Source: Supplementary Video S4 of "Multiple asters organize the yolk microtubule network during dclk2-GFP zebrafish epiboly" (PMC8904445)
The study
The authors use light-sheet and confocal microscopy to film microtubules around the large spherical yolk cell of living zebrafish embryos during epiboly, when cell layers thin and spread over the yolk, and ask how this network is arranged.

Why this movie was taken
It gives a close, three-dimensional view of one region of the yolk surface, related to the whole-embryo light-sheet movie Video S3. The embryo is transgenic Tg(Xla.Eef1a1:dclk2a-GFP). The GFP is fused to microtubule-binding doublecortin domains, so bright grey-white signal reports microtubules. Upper left: maximum projection of the region. Lower left: a cross-section through it. Right: a 3D rendering of the region in a red box with numbered axes (units not stated). There are 60 time points, one every 5 min, about 5 h; the printed clock runs from 00:00 to 04:55 (hours:minutes). Scale bars 50 µm. The orientation of the region relative to the embryo's poles is not stated.

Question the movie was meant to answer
Do the arrangement of microtubules and the three-dimensional shape of this part of the yolk surface change during epiboly, and if so how and when?

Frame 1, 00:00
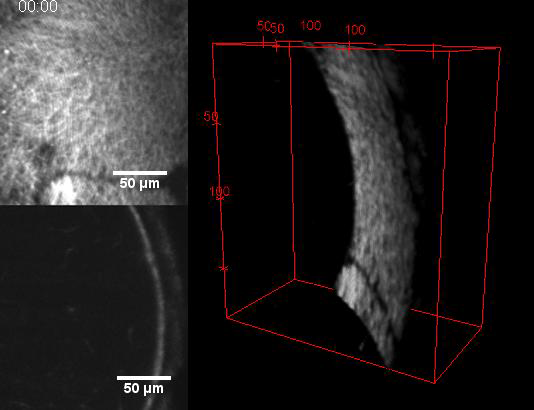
The yolk cell of the zebrafish embryo is a single giant cell whose yolk-filled core is wrapped in a thin layer of cytoplasm. Toward the animal pole this layer joins the yolk syncytial layer, which is rich in nuclei and underlies the blastoderm margin. Earlier work showed that microtubules extend from this syncytium toward the vegetal pole, and that disrupting them delays epiboly (PMC12912265), so they probably help the syncytium and its nuclei spread as the blastoderm engulfs the yolk. By marking microtubules with the doublecortin-domain GFP, the experiment can test whether the network and the surface carrying it are remodelled together over five hours.

At the start, the yolk cell holds most of this region's microtubules in a cortical mesh: fine, short-looking filaments, aligned locally but with almost no shared direction. The cross-section confines nearly all the signal to a thin, smoothly bowed shell around an almost unlabelled interior, as expected if yolk excludes the network. A narrow, microtubule-poor seam separates the mesh from a brighter patch, which is probably the edge of a neighbouring microtubule territory: in the whole-embryo movie of the same study, several such territories tile the yolk at this stage. No blastoderm is recognisable here.

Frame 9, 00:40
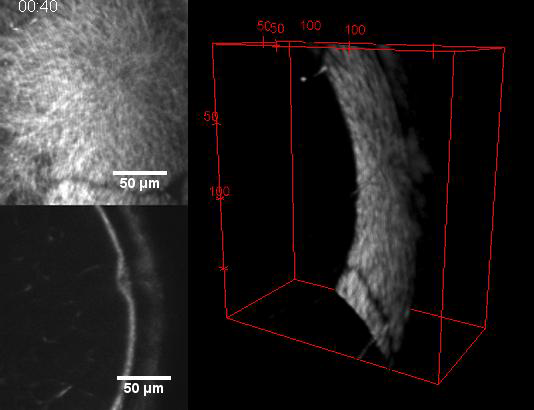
The yolk cell's cortical microtubules begin to align around one site, and the surface carrying them deforms there. The mesh resolves into longer streaks that increasingly point toward a faint centre: radial alignment, barely present at 00:00, is moderate from about 00:15 and stronger by 00:40. This is consistent with microtubules growing, bundling or being sorted around a new focus, the start of an aster; sharper focus alone would not make them converge. The neighbouring territory loses much of its visible brightness while the seam persists, probably because its brightest part is leaving the region.

In cross-section, the initially smooth shell develops a local thickening by about 00:15, which becomes a shallow inward kink by 00:40. Its gradual growth at the site of convergence suggests that aster formation and cortical bending are one process, though neither frame nor label shows what exerts the force. The whole shell also sits farther inward, but embryo drift could explain that. The fainter outer band is probably a blurred, displaced image of the array rather than a layer of overlying cells.

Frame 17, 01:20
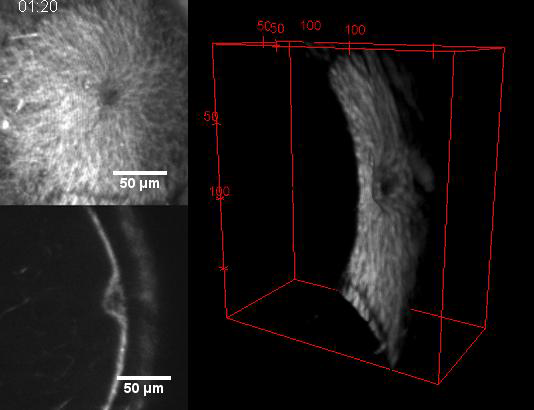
The yolk cell turns the shallow kink into a distinct pocket while its cortical microtubules complete a radial aster around it. A weakly labelled centre emerges from about 00:45 to 00:55 and is a sharp spot roughly 15 µm wide by 01:15, with filaments radiating from it in every direction; their alignment stops improving by about 01:05–01:10. In cross-section, the labelled shell now splits around a dim space, its inner face bulging some 15–20 µm into the yolk, and the 3D rendering shows a pit at a matching position. The cortex is therefore probably enclosing cytoplasm or invaginating, rather than merely bending.

Local actomyosin contraction could draw the surface inward and pull microtubules into radial alignment; alternatively, the microtubules could gather first and guide the deformation. Alignment and thickening rise together from about 00:15, so this movie does not order them, and no actin marker tests either idea. The dim centre may be microtubule-poor or hold steeply descending filaments. The neighbouring territory slides toward the region's edge, so displacement explains its fading.

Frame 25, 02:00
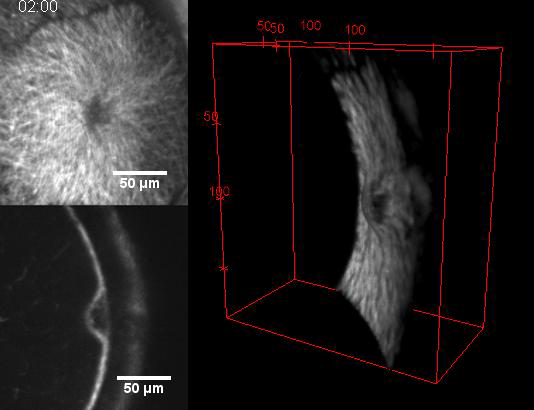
The yolk cell now broadens its pocket more than it deepens it, and the aster stays tied to that site. In cross-section the bulge grows gradually from about 35–38 to nearly 50 µm across, while its depth stays below 20 µm. Its inner face becomes a smooth labelled line continuous with the shell, with dim contents behind a fainter outer face. The microtubule layer has therefore probably been displaced inward around a lens of the yolk cell's own cytoplasm; no membrane marker can confirm this.

The radial array is maintained rather than sharpened further, and its centre shifts with the pocket as the whole region moves, so the two are coupled. From about 01:40–01:50 a curved dark seam comes into view along one side of the array, with sparser filaments beyond. It is probably the boundary with another microtubule territory, since such seams already divide the yolk in the whole-embryo movie, which also shows several asters; one convergence point therefore need not mark the vegetal pole. By 01:50–02:00 brighter tissue also enters at the region's edge, more than 110 µm from the focus. It is probably the blastoderm side of the margin, distinct from the seam.

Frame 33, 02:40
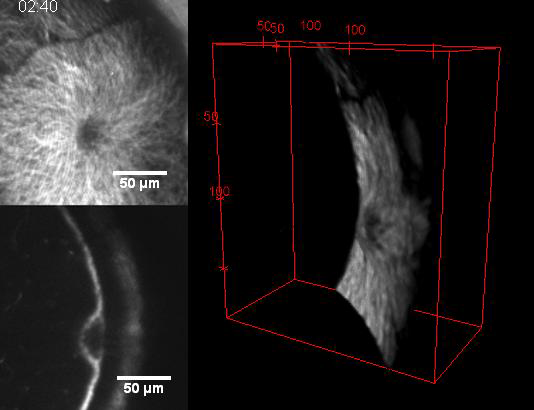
The yolk cell keeps its pocket and aster largely intact, while more of a second microtubule territory comes into view beyond the seam. Filaments there are sparser, coarser and differently aligned, and in the 3D rendering they form strands separated by a gap from the dense sheet. Both territories belong to the bare yolk cortex: the blastoderm lies on another side, as a bright edge about 125–130 µm from the focus across a dark, microtubule-poor zone. The seam is therefore not the blastoderm margin but probably a line where two microtubule domains meet and few filaments cross.

Seam and focus both shift by some 20–25 µm in the same direction, and their separation, roughly 90–95 µm, hardly changes. Most of this is thus movement of the whole region, and the blastoderm edge does not measurably approach the focus either. The pocket travels with the array, staying about 45–50 µm wide and 20 µm deep, while its inner face becomes rounder. That persistence suggests a stable structure held at the aster's centre, rather than a passing ripple of the cortex.

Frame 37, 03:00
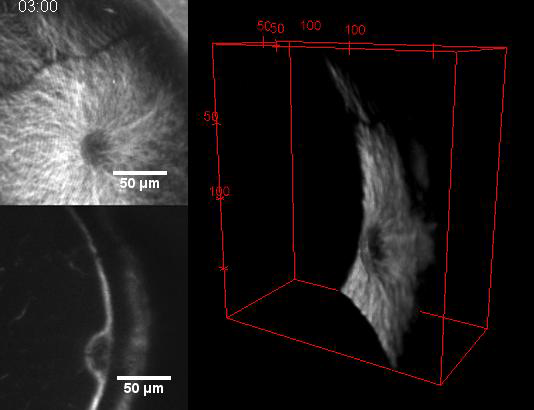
The yolk cell opens the focus of its aster further without enlarging the pocket beneath it. The weakly labelled centre grows from roughly 20 × 30 to nearly 30 × 35 µm and gains a sharper rim, mostly by 02:50, while the pocket stays about 42 µm across and about 20 µm deep. Filaments at the focus have therefore probably spread apart or followed the pocket wall inward, though a changing viewing angle could contribute. A long radial bundle becomes distinct by 02:50 and persists, consistent with bundling or tension, which this label cannot separate.

In cross-section, the shell becomes thinner and fainter about 95 µm from the pocket, matching the seam and supporting a real change in microtubule density between territories. Seam and focus again move together, by about 15 µm, and remain roughly 90 µm apart, as expected for neighbouring domains of one yolk cortex. The blastoderm edge is now clearer beyond the dark zone on the other side, still about 130 µm from the focus, so epiboly has not yet visibly reached this aster.

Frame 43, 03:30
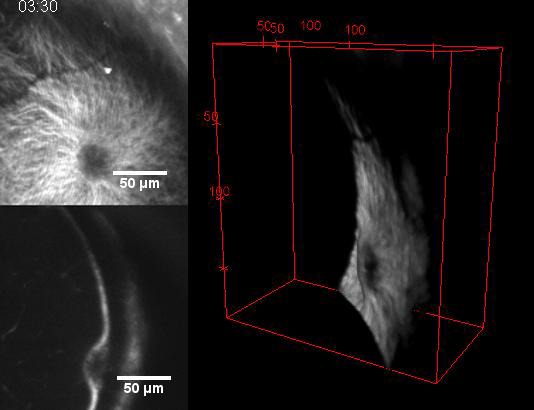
The blastoderm side begins to close on the aster, whose nearest edge draws back while its pocket stays stable. Across the dark zone, the advancing tissue edge moves from about 130 to 115 µm from the focus, and the array's edge facing it retreats from about 80 to 70 µm, mainly from 03:05. Because both change relative to the focus, movement of the whole region cannot explain them, although this side curves away from view and tilt could contribute. The seam with the other territory also comes slightly closer, from about 90 to 80–85 µm. The approaching front could be displacing or depolymerising the outer microtubules, but the label cannot distinguish these.

The weakly labelled focus becomes a rounder, evenly dim disc about 30 µm across, mainly from 03:15, and keeps nearly the same contrast with the array. In cross-section the pocket's outer face is hazy but still present, fitting a covered lens without clear loss of microtubules. The array becomes less even: thick, curved bundles strengthen on one flank, while the long bundle on the other fades, so bundling is probably reversible.

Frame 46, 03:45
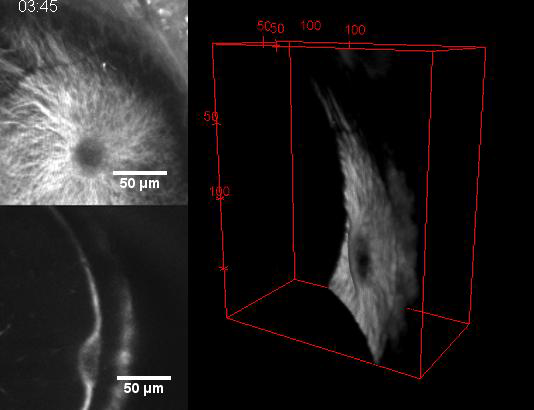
The advancing tissue edge keeps approaching the aster, while the yolk cell's two microtubule territories come into closer apposition. Along the side facing the blastoderm, that edge moves from about 115 to 108 µm from the focus. The gap between the dense array and the sparser strands beyond the seam narrows along part of its length, in both the projection and the 3D rendering, and by 03:45 those strands look longer and run more nearly in line with the array's radial filaments. This could mean that the territories are meeting under a shared pull or that microtubules are growing into the gap, though regional movement may simply bring more strands into view. The seam itself stays about 85 µm from the focus.

The focus remains a disc nearly 30 µm across with unchanged contrast. In cross-section the pocket smooths into a shallow lens about 45 µm long and nearly 20 µm thick, with weakly labelled contents and a faint outer face. The deformation at the aster's centre thus changes shape only slightly while its surroundings are being rearranged.

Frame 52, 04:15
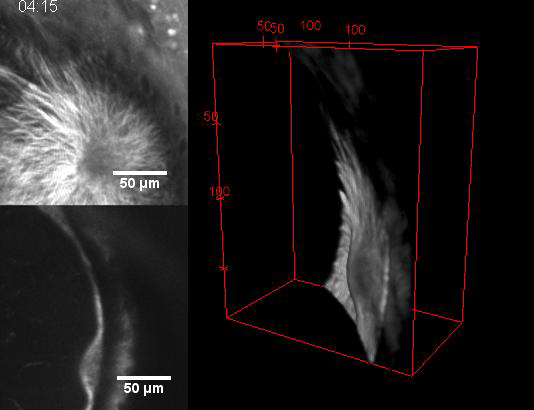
The yolk cell is filling its pocket with labelled material while the surrounding microtubules gather into thicker, straighter radial bundles. In cross-section the lens lengthens from about 45 to 55 µm at nearly constant depth, and its contents brighten. From about 03:55 the dark focus becomes a broader, grey, blurred area, its brightness rising from about 40% to over 60% of the surrounding array, whose brightness barely changes. In the 3D rendering the pit gives way to a shallow depression with a bright rim. Cytoplasm carrying microtubules or unpolymerised reporter has probably accumulated there.

On one flank, bundles extend past the dense array's edge into the gap, consistent with tension or bundling. Facing the blastoderm, the array's edge draws in from roughly 70 to 57 µm from the focus as a smooth, evenly labelled band moves in to about 93 µm. Dark ovals about 10 µm across appear in the front of this band from 04:00. They are probably external yolk syncytial nuclei, which exclude microtubule label and sit ahead of the blastoderm at later epiboly (PMC12912265, PMC2652113). The thicker layer entering the distant shell is then the external yolk syncytial layer leading the margin, though no nuclear marker confirms it.

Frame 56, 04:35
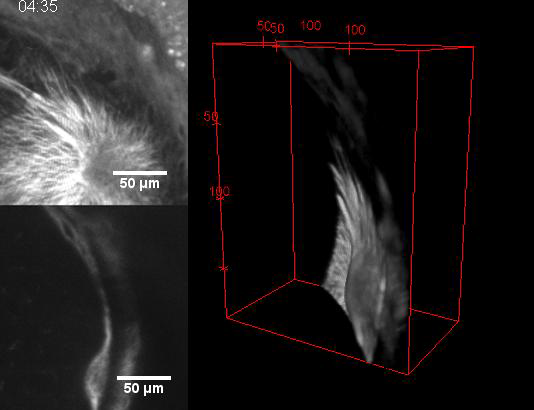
The external yolk syncytial layer now seems to be advancing over the yolk cell's cortex toward the aster, ahead of the blastoderm. In the projection a smooth band with dark ovals, probably syncytial nuclei, widens between the speckled blastoderm and the microtubule-poor gap. In cross-section the thicker layer advances and splits into two labelled lines around a dim space, clearest from 04:25. These could be microtubules above and below the nuclei or deeper cytoplasm of the syncytium. The single-layered shell between it and the pocket shortens from about 90 to 65 µm, which drift alone cannot explain, although curvature could contribute.

The dense array's edge also draws in, from about 57–68 to 48–59 µm from the focus depending on direction, and its outer tips retreat in 3D, so a dark gap persists just ahead of the front. The cortex may be shrinking, or microtubules depolymerising at its edge. On one flank, bundles sharpen beside this gap, consistent with tension. The pocket becomes more compact but stays about 20 µm deep, its contents still labelled. This is one aster being approached from one side, so the movement does not show that it lies at the vegetal pole.

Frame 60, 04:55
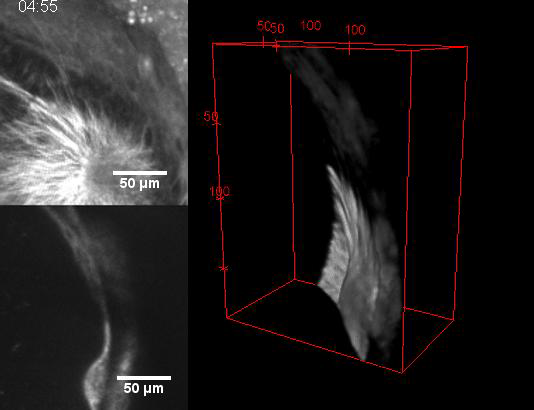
The external yolk syncytial layer keeps closing on the aster, and the yolk cell loses more of the sparse microtubule zone between them. On the side facing the blastoderm the front moves from about 84 to 72 µm from the focus and the array's edge from about 48 to 41 µm. In cross-section the thick leading layer advances while the pocket barely moves, shortening the thin shell from about 65 to 50–55 µm; this continued approach favours real advance over drift. The layer's two lines blur into a broader band, so its internal arrangement cannot be read.

The array's faint outer filaments recede, leaving a blunter edge and a few fine strands across the gap. Inside, microtubules coarsen into thick radial bundles separated by dark slits, consistent with bundling, perhaps under tension, as the aster shrinks. The labelled pocket persists, about 20 µm deep.

Over five hours, then, a mesh with little shared direction became an aster centred on an inward bulge that formed within about 80 minutes. Its edge began to retreat after about 03:05 and most strongly in the last hour, in step with the approaching front. The movie ends before the front reaches the focus.

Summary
The zebrafish yolk cell carries its microtubules in a thin cortical layer around the yolk, which the blastoderm engulfs during epiboly. In this dclk2-GFP embryo that layer is divided into territories by microtubule-poor seams, and one territory becomes an aster. At 00:00 a fine mesh with little shared direction covers a smooth, outward-bowed surface. A local thickening appears by 00:15, a kink by 00:40 and a pocket 15–20 µm deep by 01:20, while filaments come to radiate from the same point. The pocket broadens and persists, and its focus opens to a dim disc about 30 µm wide by 03:00–03:30. From about 03:55 it fills with labelled material. The blastoderm side enters the region by about 02:00. The advancing tissue front stays about 125–130 µm from the focus until about 03:00, then closes to about 72 µm by 04:55. From 04:00 its leading band, with dark ovals that are probably nuclei, looks like the external yolk syncytial layer. The array's facing edge retreats from about 80 to 41 µm over the same period, and its filaments gather into thick bundles. Tension, possibly from actomyosin, could shape the array, but no force, actin or membrane marker tests this.

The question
Yes, both change. Microtubules reorganise from a mesh (00:00) into a radial aster (alignment rising from about 00:15 and complete by about 01:10), then into a smaller, coarsely bundled one (after about 03:05, mostly 03:55–04:55). The surface goes from a smooth curve to a local inward bulge (kink at 00:40, distinct by 01:20) that lasts to the end. Its contents change more than its depth.

The movie answers partly. It shows what changes and when, for one aster in one embryo, and that bulge and focus coincide. It does not establish which causes which. Matching this region to the whole-embryo movie shows that it lies to one side of the vegetal view, among several territories, so the focus is not evidently the vegetal pole. Movement and tilt limit small measurements. The reporter may also matter: doublecortin itself promotes microtubule nucleation and stability (PMC7726794), so the DCX-domain fusion could help create these asters, and unlabelled embryos may not have them.

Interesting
1. The pocket stays about 20 µm deep while its contents go from dim to labelled after 03:55, as the front approaches. It may be a lens of yolk-cell cytoplasm gathered at the aster's centre; other movies of the study show rounded, labelled centres in several asters at once. The filling is clear; what fills it is uncertain. Membrane and free-cytoplasm markers, with local laser ablation of actomyosin, could test this.

2. Seams divide dense from sparse microtubules from the start, and the aster and the seam beside it keep a nearly constant spacing for over an hour. They are probably boundaries between microtubule territories of one yolk cell, not the blastoderm margin. I am confident of this distinction, less so of what makes a seam. Imaging growing ends (EB3) on both sides could show whether the domains have opposed polarity.

3. The array's edge retreats as the syncytial front advances, keeping a microtubule-poor gap between them. The front might remove microtubules, or cortical shrinkage might draw both together. The timing is clear; the mechanism is a guess. Photoconverted tubulin and laser cuts across bundles could separate these, and antibody staining of tubulin in embryos without the reporter would test whether the aster forms naturally.

